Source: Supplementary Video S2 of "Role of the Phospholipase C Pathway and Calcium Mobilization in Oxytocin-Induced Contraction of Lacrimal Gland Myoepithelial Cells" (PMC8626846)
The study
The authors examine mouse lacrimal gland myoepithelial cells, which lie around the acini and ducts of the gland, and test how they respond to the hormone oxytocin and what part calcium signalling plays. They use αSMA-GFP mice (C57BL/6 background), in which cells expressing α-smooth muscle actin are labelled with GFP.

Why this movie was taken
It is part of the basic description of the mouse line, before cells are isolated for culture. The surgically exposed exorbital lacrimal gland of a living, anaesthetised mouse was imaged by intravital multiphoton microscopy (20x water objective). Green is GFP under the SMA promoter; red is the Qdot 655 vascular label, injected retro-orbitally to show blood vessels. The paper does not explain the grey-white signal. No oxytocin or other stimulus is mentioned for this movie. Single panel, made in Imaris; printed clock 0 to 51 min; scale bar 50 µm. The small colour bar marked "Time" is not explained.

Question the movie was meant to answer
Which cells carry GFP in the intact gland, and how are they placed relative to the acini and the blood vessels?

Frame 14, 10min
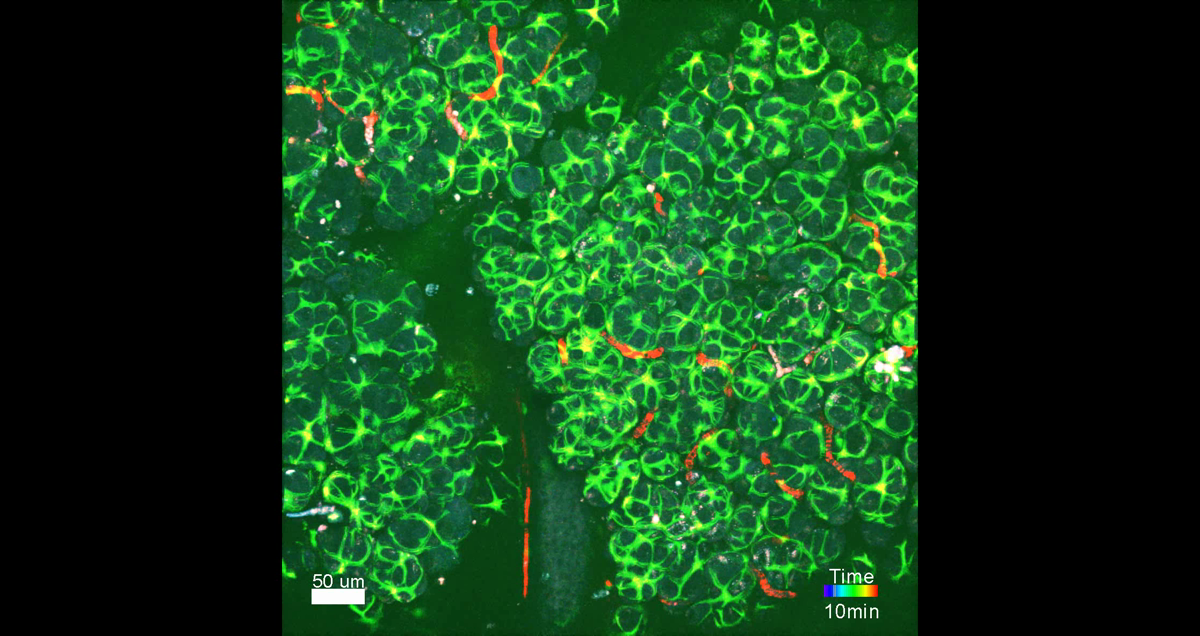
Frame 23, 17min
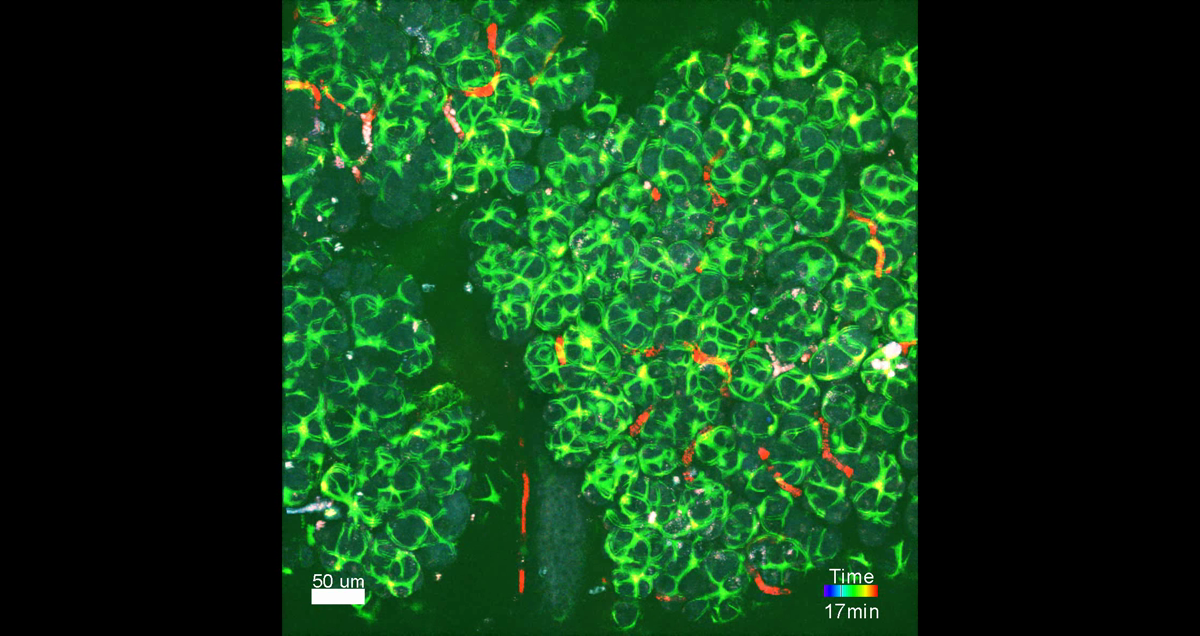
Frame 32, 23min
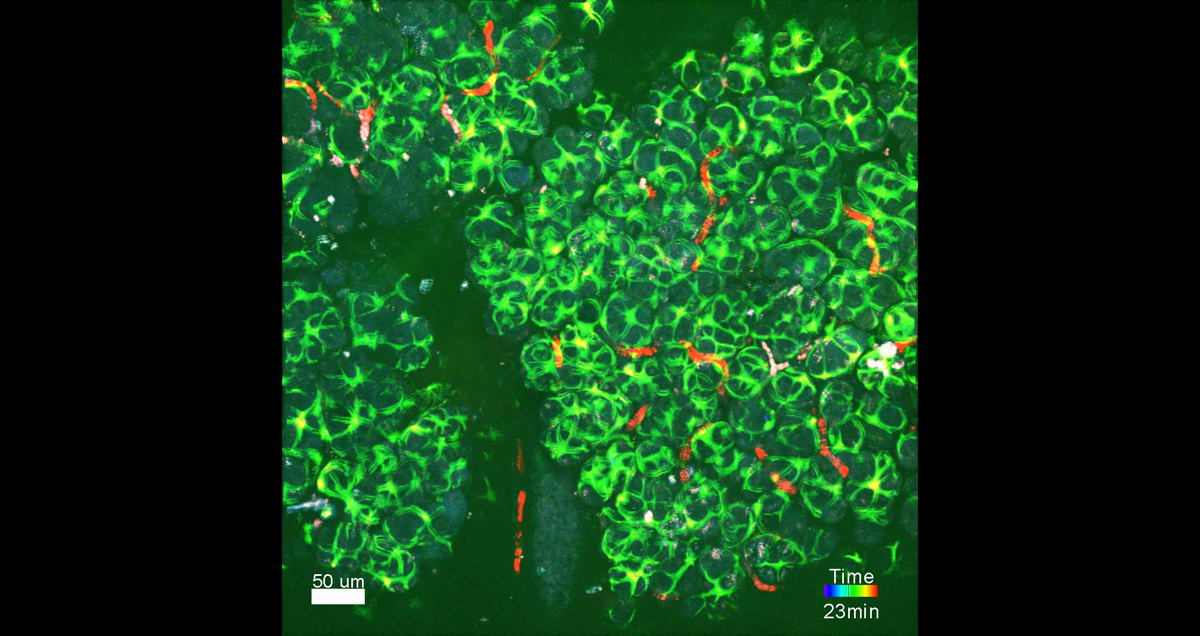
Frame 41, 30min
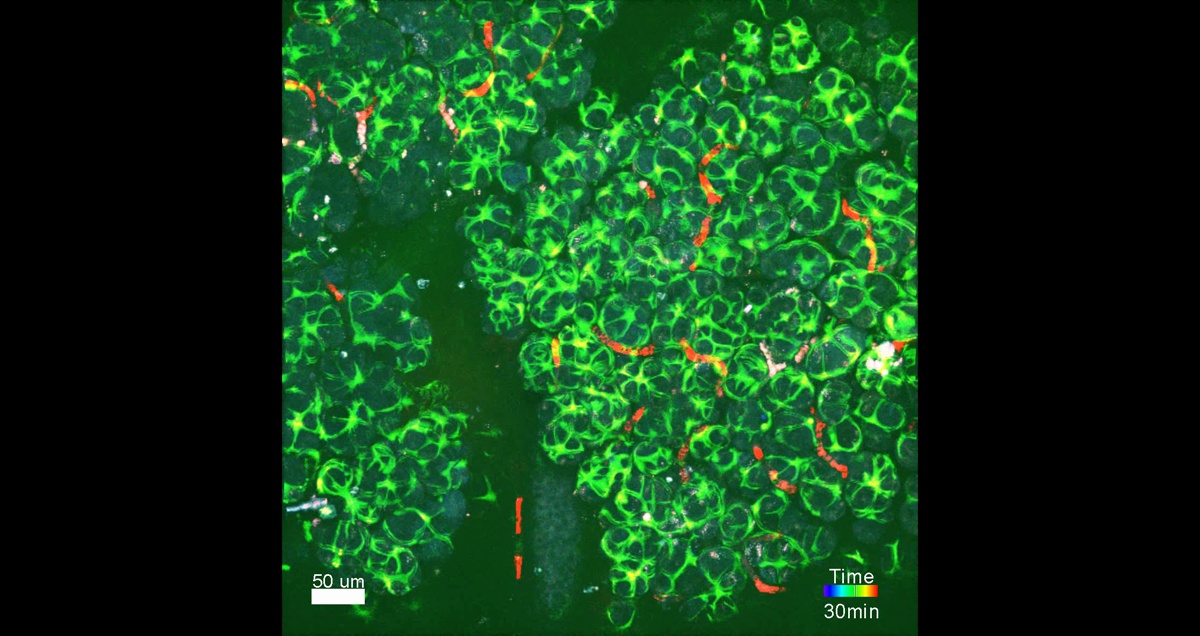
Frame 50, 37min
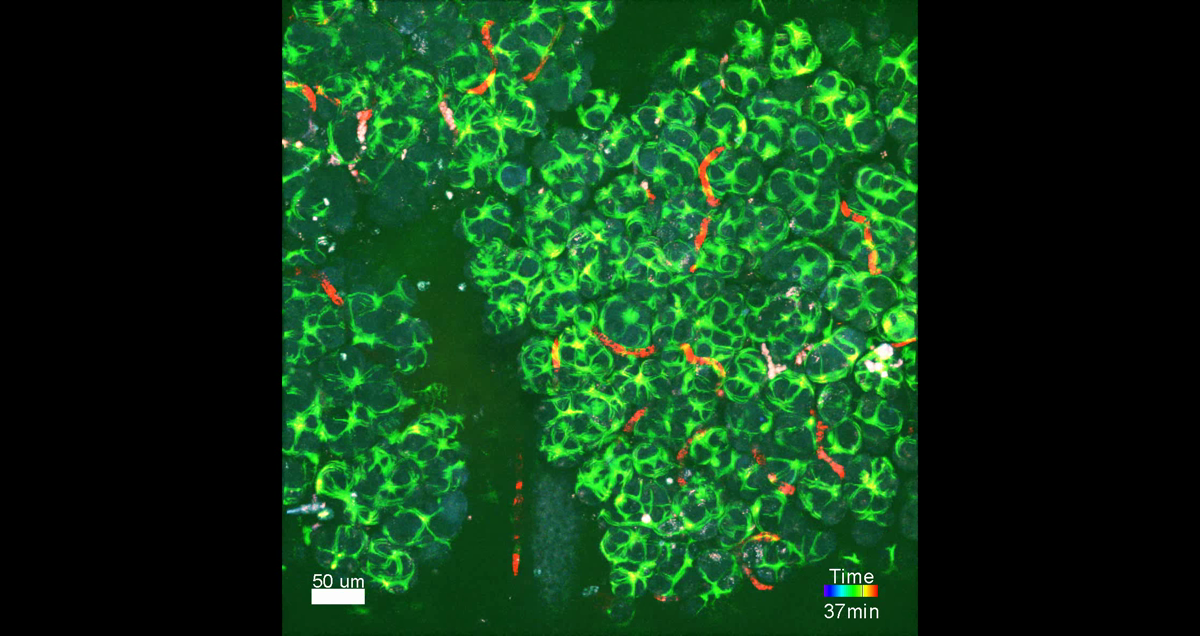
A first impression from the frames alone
Bright columns and dark gaps creep one way along a failing interlobular vessel. Seen: the vessel is nearly continuous early. It then holds a bright column with a trailing gap, more columns follow (about 17 to 30 min), it becomes beaded (35 to 41 min), and it ends as specks. Earlier notes measured creep of up to about 10 µm per minute past fixed marks. Inference: blood is nearly stalled here while many lobular capillaries stay filled. Surgical exposure or pressure, leukocyte plugging or upstream constriction could cause it. Depth drift alone would not easily move gaps past fixed marks, but sampling every 44 s or so could alias faster flow.

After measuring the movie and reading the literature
Blood nearly stalls in an exposed gland's vessel
In one thin vessel of one exposed mouse tear gland, stretches of dyed plasma and dark gaps crept in steps, mostly one way, at about 3 to 10 micrometres per minute, so blood there had nearly stopped; the cause was not tested.

What this movie cannot test comes first: there are no line scans, labelled blood cells, raw depth stack, second mounting or second animal. Flow speed is read from images 44 s apart, and the cause is inferred.

A thin vessel runs between two lobules of the exposed lacrimal gland. Filled with Qdot plasma at first, it later breaks into bright columns and dark gaps that creep down the image. The observation holds for this one vessel. Of 12 edge windows, 11 gave a fit and 10, on about 7 columns, gave speeds stable against threshold, 3.2 to 10.3 µm/min. My tracker favoured downward motion, so direction rests on two unbiased tests: 95 of 171 linked steps went down, 41 up and 35 hardly moved; and the direction score of 0.241 exceeded all 300 shuffles of frame order, maximum 0.079. The movement is therefore mostly, not strictly, one way, and it is stop-and-go: columns stand still for many minutes.

Depth drift does not easily explain the moving gaps. In frames 21-25 dye beside a GFP spot falls from about 160-200 to 2-21 and then returns, while the spot only dips from 50 to 40 and recovers to 47, and a nearby bead stays at 53-60. Depth drift does spoil the ending: GFP marks along the vessel fade almost away, so the final specks do not prove that the vessel emptied. Fast flow sampled too slowly is unlikely, since columns keep their shapes and shift gradually, but is not formally excluded.

The best reading is blood nearly stalled, with packed red cells as the dark gaps (inference). In one episode, frames 12-18, a column shortens against a standing break beside a GFP spot, as if plasma seeped past a plug. Whether a plug, a mural cell or low pressure is responsible is untested. Incision, spatula, capsule removal and anaesthesia make the preparation the likeliest cause.

Is the stall wider? Five neighbouring vessels gave no consistent creep. One looks sluggish by eye and another's pattern becomes more fixed, so neither regional stall nor normal flow around it is shown.

The paper's text does not mention flow. Fig. 2A stars this very vessel, still continuous. S1 has no vessel label, so repetition is untestable. The nearest opened paper describes capillary stalls in cortex; what is left is the organ and the slow creep. This is a modest new case of a known kind, and mainly a caution about perfusion in this preparation.

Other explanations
1. Depth drift of a tilted vessel: about 6% for the moving gaps; likely for part of the late loss. For: upper GFP marks and acini leave the volume; the GFP spot falls from about 50 to 40 during the gap and to 12 at the end. Against: it is 47 again when dye returns, the bead stays at 53-60, and red drops far more (from 160-200 to 2-21).
2. Aliasing of normal fast flow: about 4%. For: 44 s sampling, and 41 of 171 steps are upward. Against: irregular columns keep their shape and move gradually, and shuffled order loses the direction. Cannot be excluded without line scans.
3. Travelling constriction of the wall: about 3%. For: GFP-positive spots lie along the vessel. Against: they stay put and do not brighten; column width is about 4 px early, 5.5-6 px late. Width inside gaps cannot be seen.
4. Slow lymphatic filled with leaked dye: about 2%. For: the speed. Against: narrow and bright at frame 1; the authors mark it as a blood vessel.
5. Within the stall explanation, a local plug or mural-cell narrowing near y 518-530: about 15% as contributor. For: in frames 12-18 the column shortens against a standing break beside a GFP spot. Against: that is 1 episode; no leukocyte, platelet or lumen measurement.

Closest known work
Nearest, opened: PMC10495839, two-photon capillary stalls in mouse cortex, recognised by red-cell shadows fixed between frames and by frame-to-frame correlation; it notes that small shifts still mean µm/s rather than the usual mm/s. Same: dyed plasma with dark cell shadows and near-zero flow. Left as new: only the organ (lacrimal gland), the slow stop-and-go creep over tens of minutes, and that it occurs in the vessel starred in the source figure.
Opened: PMC3561179, low flow and stasis in exposed mouse placenta with dextran plasma label. Same: near-stasis under intravital imaging. Differs: open blood spaces, no creeping columns in the passages read.
Opened: PMC7434984, the lacrimal intravital method with the same incision, spatula and PBS steps; passages returned report no stall.
Opened: PMC6203801, intravital calcium imaging of secretory organs including lacrimal gland; the one passage returned says nothing about stalls.
Not opened, abstracts only: PMC10581236 (photothrombotic stalls), PMC6048163 (red-cell flow analysis).
Nine searches found no openly indexed report of stalled flow in lacrimal gland.

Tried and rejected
- My edge tracker favoured downward motion, so its unanimous direction is not used as evidence; symmetric linking and the shuffle test replace it.
- My first draft said 10 of 11 edge fits; the right count is 11 of 12 windows, of which 10 are threshold-stable.
- Frames 40-47 speed dropped as threshold-dependent.
- My first draft's suggestion that sluggish flow was regional is withdrawn: 5 neighbouring vessels gave no consistent direction. The pattern-fixing in one neighbour is a single, unexplained case; v860 also rises (0.52 to 0.70) but with an intermediate fall to 0.34, and v700 does not.
- A narrow fixed window missed the vessel early. Lobule and tube registration disagreed with marks near the vessel, so local marks were used.
- Best lag 0 in other vessels cannot tell fast flow from a static pattern, so it is not evidence of normal flow.
- S1 has no vessel label.

